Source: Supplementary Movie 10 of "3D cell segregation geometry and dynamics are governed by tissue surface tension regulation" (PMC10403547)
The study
The authors mix two vertebrate cell types in suspension, film the 3D aggregates they form, and test what the actomyosin contractile system does in aggregation and in the arrangement of the cell types.

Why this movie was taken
It is the negative control for an experiment on non-muscle myosin 2 assembly. A431 human epithelial carcinoma cells overexpressing an inactive, truncated mutant of the myosin assembly inhibitor S100A4 (A431-ctrl, green, GFP) are mixed with HT1080 human fibrosarcoma cells (red fluorescent label; dye not stated for this mix). The colours mark cell type only, not myosin activity. The cells sit in a non-adherent agarose microwell. Left: 3D reconstruction from structured-illumination optical sections about 10 µm apart, drawn in a box. Right: simultaneous epifluorescence, seen from below. One image every 10 min; printed clock 1.0 to 49.0 h. Scale bars 100 µm.

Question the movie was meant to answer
How are the two cell types arranged within the aggregate over time, and does the arrangement change?

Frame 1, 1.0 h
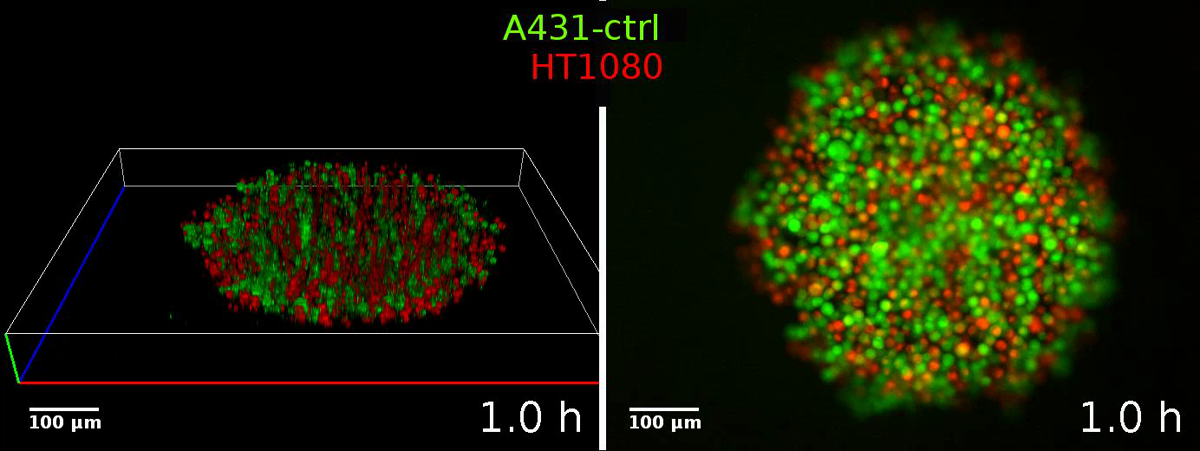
Two tumour cell types, newly settled together in a non-adherent well, are at the start of aggregation: they can grip only one another. A431 cells, marked by GFP, are epithelial and in other work join mainly through E-cadherin. HT1080 fibrosarcoma cells are mesenchymal, motile and known mostly for N-cadherin. In such mixtures, cadherins hold neighbours together while non-muscle myosin 2 filaments pull on cortical actin, setting how strongly cells round up, spread their contacts and compact the mass. Differences in adhesion and cortical tension can then sort the types apart. Active S100A4 disassembles myosin 2 filaments [PMC3924328]; the truncated mutant here should not, so A431 contractility is presumably near normal, making this the reference for that perturbation.

At 1 h the cells are still largely individuals. Most are round, with dark gaps between many of them, so broad cell-cell contacts have not yet formed in most places. Together they make a wide, shallow layer about 565 µm across with a ragged rim. Both types occur at the edge and in the interior, with only small same-type clusters, as random settling would give. Intermediate-hued cells probably reflect overlap through the depth in epifluorescence, not a third population. No sorting is evident yet.

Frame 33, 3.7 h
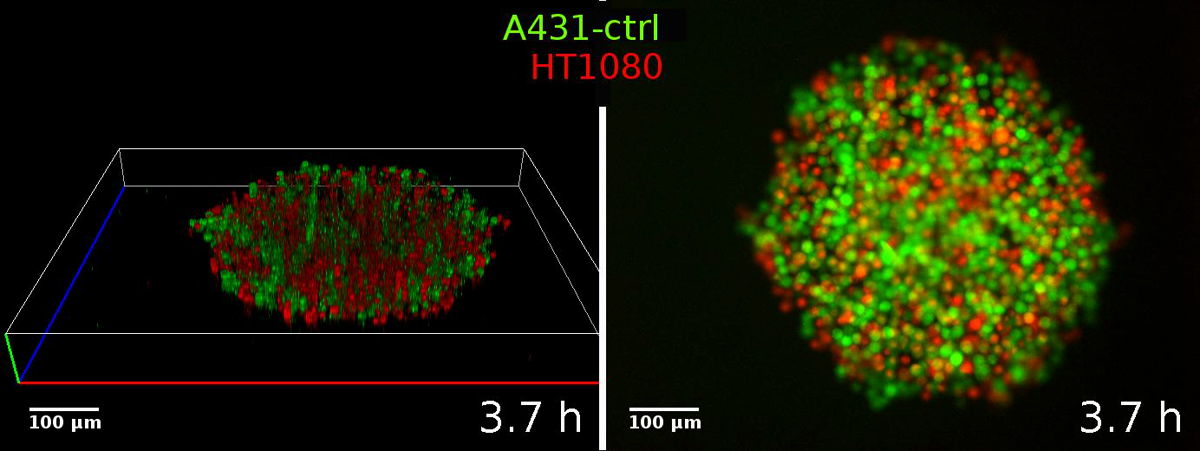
The cells are beginning to cohere into a shared mass, but compaction is slight and the two types remain intermixed. Neighbours have closed some of the dark gaps between them, and the rim has drawn in unevenly: the layer shortens by about 4% along one axis (570 to 545 µm) and its projected area falls by about 9%, while small groups on two opposite flanks lag behind as points. Early cadherin contacts are probably growing as actomyosin tension pulls neighbours together, although settling and passive packing could contribute, and defocus in the thickening centre may hide some gaps.

Most cells are still round, so contacts probably remain limited. A431 and HT1080 cells both persist at the rim and in the interior. The A431-rich centre was already present at 1 h, and the HT1080 patches are small, so neither is convincing evidence of sorting. The picture advances in steps, so the pace within this interval cannot be judged.

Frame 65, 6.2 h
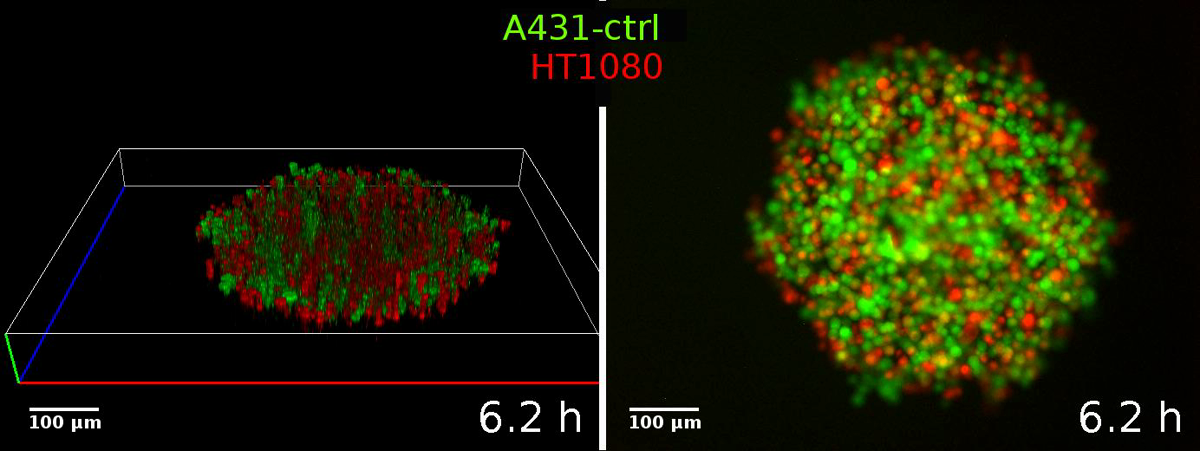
The aggregate is remodelling locally more than it is shrinking. Its overall width stays at about 550 µm, but one flank draws in, leaving bare well where loose HT1080 and A431 cells sat before, while small points persist on other flanks. Cadherin contacts and cortical tension are probably reeling in weakly attached rim cells, though their own crawling over neighbours could do the same. So whole-mass compaction is still weak.

Inside, the neighbourhood pattern has changed: many individual cells can no longer be matched, and A431 cells near the centre form a few broader, less separable patches, consistent with growing homotypic contacts. Because the centre is out of focus, overlap through the depth could also make them look fused. HT1080 cells remain scattered among them, and both types still share the rim, so there is local exchange or clustering at most, without aggregate-scale sorting. The images update in a single step here, giving no rate.

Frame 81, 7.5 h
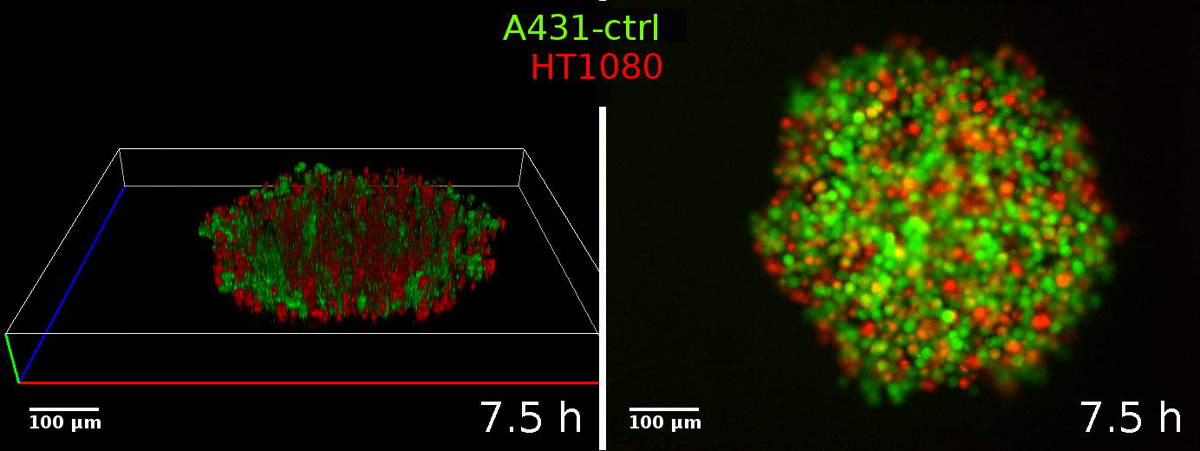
The aggregate is trading cells in and out along its edge without contracting: its span stays about 550 µm and its outline becomes no more lobed. Some loose cells on one flank have drawn in while small groups elsewhere sit slightly further out, and the shallow dips between projecting groups are no deeper than before. Cadherin contacts under actomyosin tension are probably reeling in weakly held cells in some places, while other rim cells crawl or settle outward. Pull within groups has therefore not yet begun to divide the mass.

Near the centre, a bright A431 patch persists and has broadened, with another beside it. This fits strengthening A431-A431 contacts, although blur through the depth could still exaggerate the merging. HT1080 cells remain between these patches, and both types occupy the rim, so clustering remains local, with no core-and-shell arrangement.

The change arrives in one early step; the image then repeats as the clock runs, so this stillness does not show that the cells have stopped moving.

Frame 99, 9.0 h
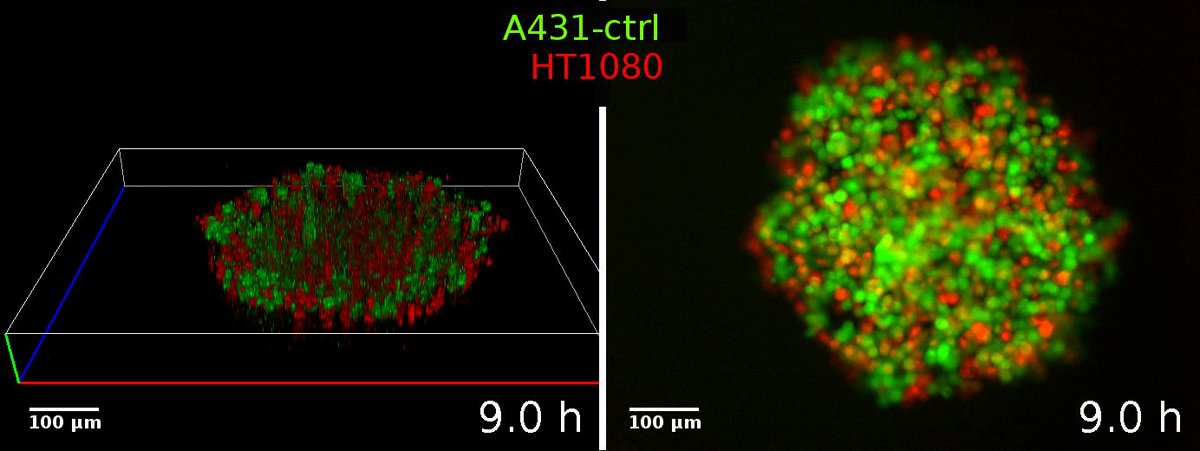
The A431 cells are consolidating local clusters while the aggregate as a whole hardly compacts, still about 550 µm across. Near the centre, two small bright A431 groups give way to one broader patch with a narrow extension by 7.8 h, and the patch is still there at 9.0 h in altered shape. Its persistence across separate images favours a real, remodelling cluster over chance overlap, though blur through the depth still hides its cell borders. E-cadherin contacts probably hold these cells together while cortical actomyosin reshapes them; the extension could be a stretched cell or several in a row.

Elsewhere, A431 cells lie in short chains and small clumps between HT1080 cells, many cells remain round, and some dark gaps persist. HT1080 cells are conspicuous at the tips of the two opposite points, but both types still share the rim, so this is local clustering without an HT1080 shell. The image changes in only two steps, so no speed can be read.

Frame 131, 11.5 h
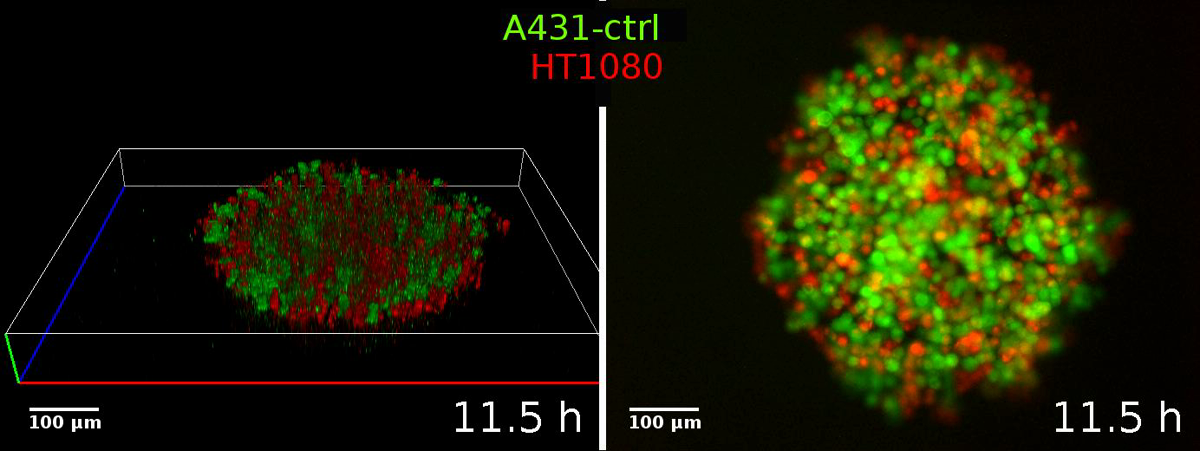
The aggregate is still rearranging without net compaction. It keeps its roughly 550 µm span between the two opposite points but lengthens across the other axis, from about 530 to 570 µm, with blurred groups of cells now projecting at both ends. Rim groups may have spread or shifted outward while tension elsewhere smoothed the flanks. Cells settling, or lying out of focus, could also lengthen the outline, because the 3D view shows no matching elongation.

Near the centre, the bright A431 patch now shows several rounded cells, so its earlier fused look was partly blur. It remains an A431-rich neighbourhood, with another elongated A431 group beside it, consistent with E-cadherin holding neighbours together as they shift. A small HT1080 cluster now lies nearby, through cell movement or a change in focal depth. Both types still occupy core and rim, so sorting remains local. The change comes in one step between 10.2 and 10.7 h, so its speed is unknown.

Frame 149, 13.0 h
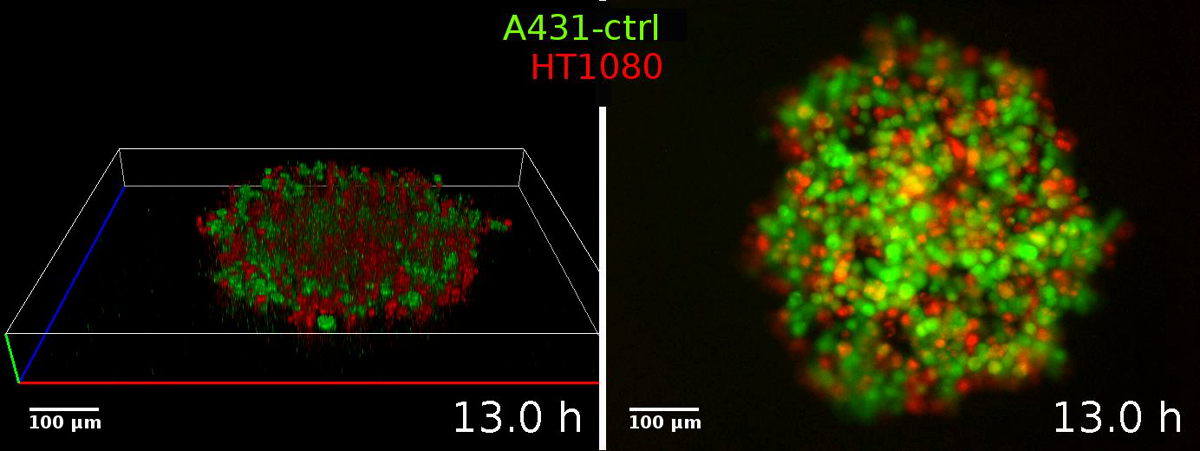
The aggregate is pulling itself into cohesive local groups, opening weak spots between them, while its overall size barely changes (about 565 µm between the opposite points). By 11.8 h a small gap near one end has widened to roughly 50 µm, several cells across. At 13.0 h it is narrower, with HT1080 cells along and partly across it, while other dark gaps show beside the centre and near a notched flank. Cortical actomyosin probably tightens well-bonded neighbours faster than the links between groups can hold, and motile HT1080 cells may then crawl into the space. A change in focal depth could mimic part of this opening and filling.

The central A431 neighbourhood persists, appearing blurred together at 11.8 h but as distinct round cells at 13.0 h, so its cells have still not visibly merged into a smooth epithelial mass. At one point, A431 cells form a neck behind an HT1080-bearing tip, a mixed attachment. Both types still share core and rim, so there is no aggregate-scale sorting.

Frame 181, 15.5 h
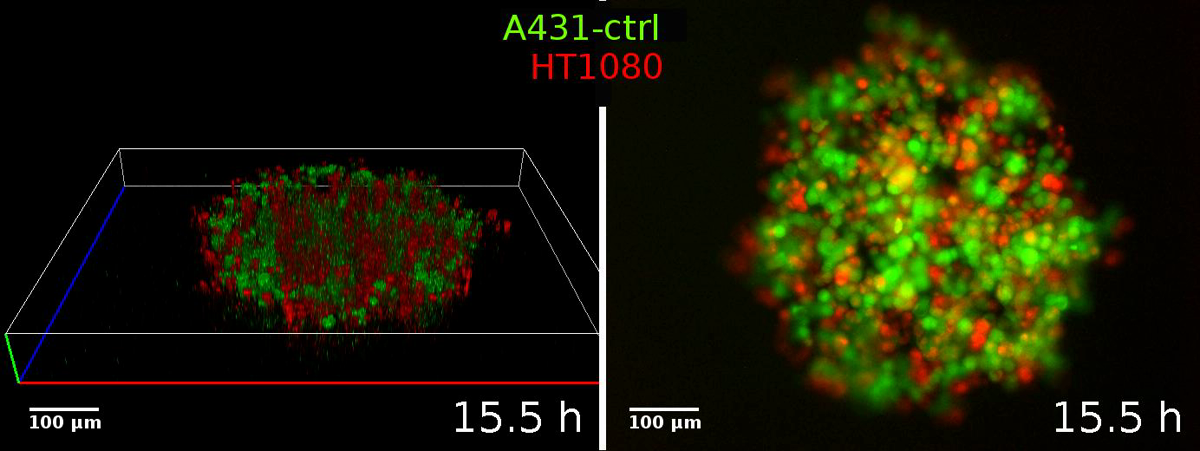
The aggregate is still exchanging neighbours and loosening in places instead of compacting. It spans about 580 µm between the opposite points, up from 560, as an HT1080-bearing group on one flank moves outward, and it lengthens slightly on the other axis too. Here contractility has probably not overcome weak links between groups. HT1080 cells crawling outward, or settling that flattens the mass, could each give this spread; part may be defocus at the rim.

Inside, several dark gaps have shifted or newly opened, so cells remain loosely bonded. Near the centre, A431 cells now form a more continuous, elongated tract with indistinct borders, consistent with E-cadherin contacts widening, though depth blur could also join them. HT1080 cells gather in small compact clumps on its flanks and near the rim. Clustering thus grows somewhat clearer locally, but both types still share core and edge. A single image update, between 14.2 and 14.7 h, carries the whole change.

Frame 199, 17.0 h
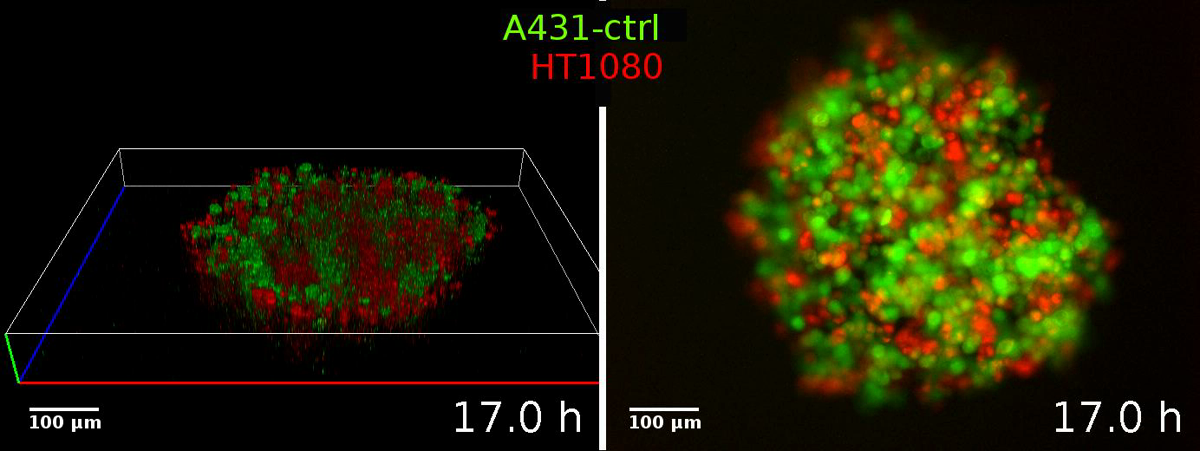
The A431 and HT1080 cells are drawing into coarser same-type neighbourhoods while the aggregate's outline is still pulled about locally. By 15.8 h the span between the opposite points shortens from about 580 to 540 µm as the protruding HT1080-bearing tips draw in, but it is back to about 565 µm at 17.0 h, so cohesion pulls these tips in without holding the gain. Partial defocus of the tips may exaggerate this rebound. A notch deepens on one flank, probably where well-bonded groups contract away from each other.

Inside, short elongated A431 groups at 15.8 h give way by 17.0 h to a broader A431 tract reaching toward one point, consistent with E-cadherin contacts joining small clusters. HT1080 cells form compact clumps near the notch and between A431 areas, and the 3D view also looks patchier. Both types still occupy rim and interior, so this is coarsening, not core-and-shell sorting. The cells' apparent stillness from 15.8 to 16.7 h is a repeated image.

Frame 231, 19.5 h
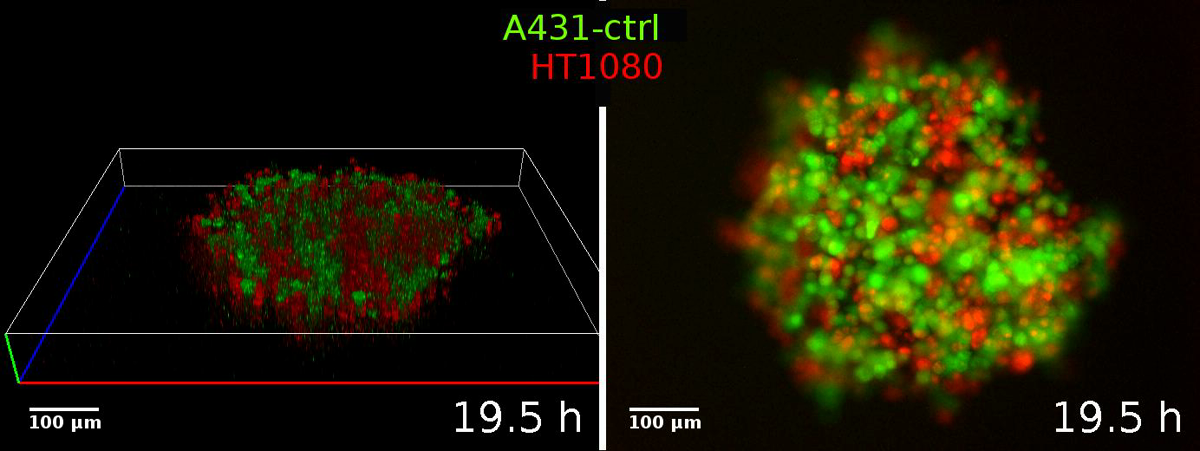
The aggregate now looks pulled tight between projecting rim groups: the flanks between the tips draw in while the tips stay out or extend, giving a more angular outline. Its span between the opposite points grows slightly, from about 565 to 585 µm, so there is still no net compaction. The flank that was already notched has sunk further, from roughly 45 to 65 µm inside the line joining its neighbouring tips. Another flank has become nearly straight, bordered by a thin, stretched-looking strand running to an HT1080-bearing tip. Actomyosin tension carried along linked rim cells could draw both in, though HT1080 cells crawling outward could also draw out the tips, and many of these are out of focus.

Inside, HT1080 cells form larger compact clumps on either side of an elongated A431 group, while the A431 patch beside one point persists. The broader central A431 tract is now more interrupted by HT1080 cells, so that earlier joining was partly reversible or due to depth blur. Both types still occupy rim and interior, leaving sorting local. All this arrives in one update between 18.2 and 18.7 h.

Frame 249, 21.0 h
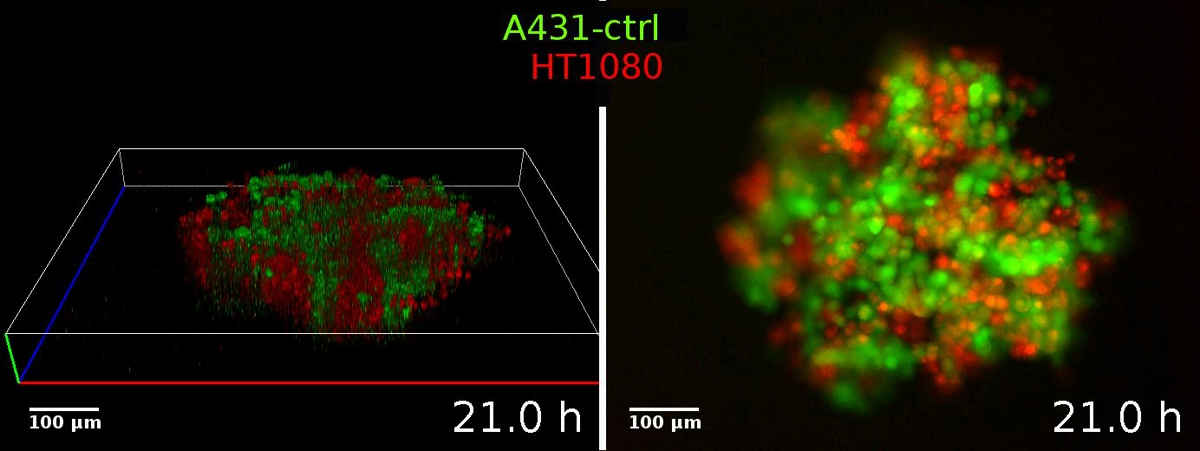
The aggregate is breaking up its outline into cohesive, mixed lobes, as contraction becomes stronger within groups than between them. The flank that was already indented at 19.5 h sinks into a notch roughly 80 µm deep by 21.0 h, while a shallower dip on the opposite side of the same lobe persists, now lined by HT1080 cells. Cells within the lobe are probably pulling together faster than their links to the rest can hold, although HT1080 crawling could also have emptied the notch. The mass shortens across this axis, roughly 575 to 535 µm, but still spans about 590 µm between the opposite points. A bright elongated A431 cell beside an HT1080 cell, probably the same pair, stays nearly in place, so the rim is reshaping more than that part of the interior.

By 19.8 h two HT1080 clumps are more compact. At 21.0 h one lies at the dip and the other within the lobe, bordered by A431 cells; the 3D view also shows broader patches of each type. Blurred rim groups may be lifting as the mass thickens. Both types still share rim and interior, so no shell has formed.

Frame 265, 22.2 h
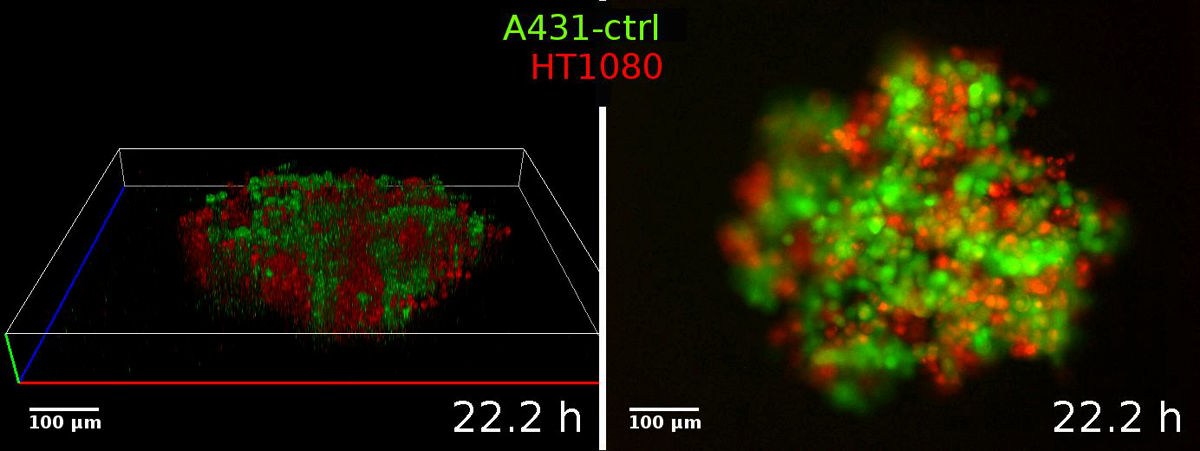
The A431 and HT1080 cells show no measurable rearrangement between 21.0 and 22.2 h. Individual cells, both notches beside the mixed lobe and the HT1080 clumps all keep exactly the same positions and shapes in both views. Living cells in so loose a mass would be expected to shift at least slightly in over an hour, so this is almost certainly one image repeated under a running clock, not a mechanical arrest of the aggregate. It therefore cannot show whether the notches are stable or whether actomyosin tension and adhesion have come into balance. The last established state still stands: same-type patches have coarsened within a lobed aggregate, and both cell types share its rim and interior.

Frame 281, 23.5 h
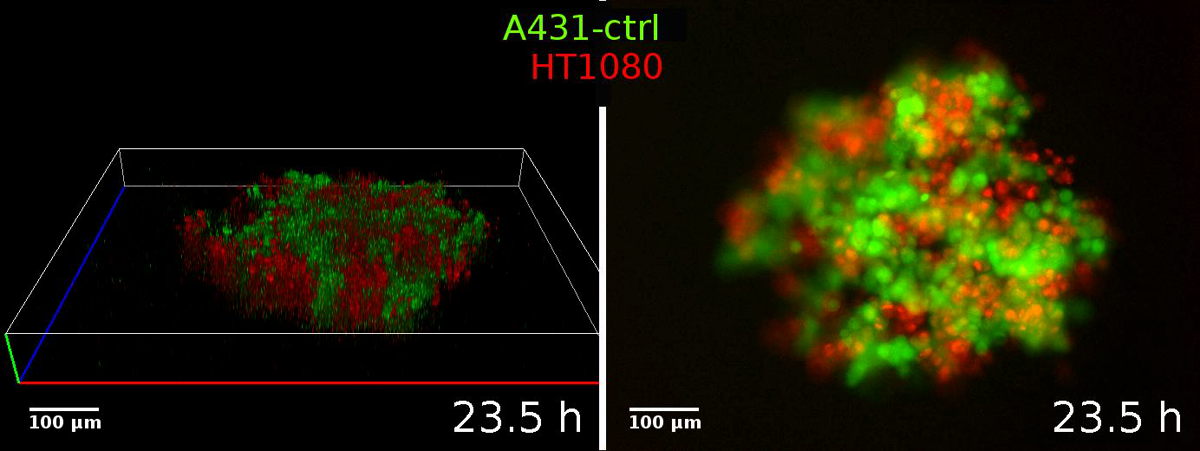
The aggregate is now compacting modestly, and its A431 cells are packing into larger homotypic clusters. Its span falls from about 585 to 570 µm between the opposite points and from about 530 to 500 µm across the other axis, where an A431-rich rim group is drawn inward. Both indentations beside the mixed lobe become shallower, so groups that had pulled apart there are being brought back together, probably by actomyosin tension acting through cadherin contacts. The gathering is uneven: one HT1080-bearing tip still lags outside, and the indentation beside it widens as its neighbours draw in. Thickening of the mass could also narrow the outline.

Near the centre, separate round A431 cells give way to an elongated, tightly packed cluster with a second beside it, consistent with widening E-cadherin contacts, though focal change may soften the borders. HT1080 cells form broad neighbouring clumps, and the 3D view shows larger alternating patches. Both types still share rim and interior. The change comes in one update by 22.5 h; the image then repeats.

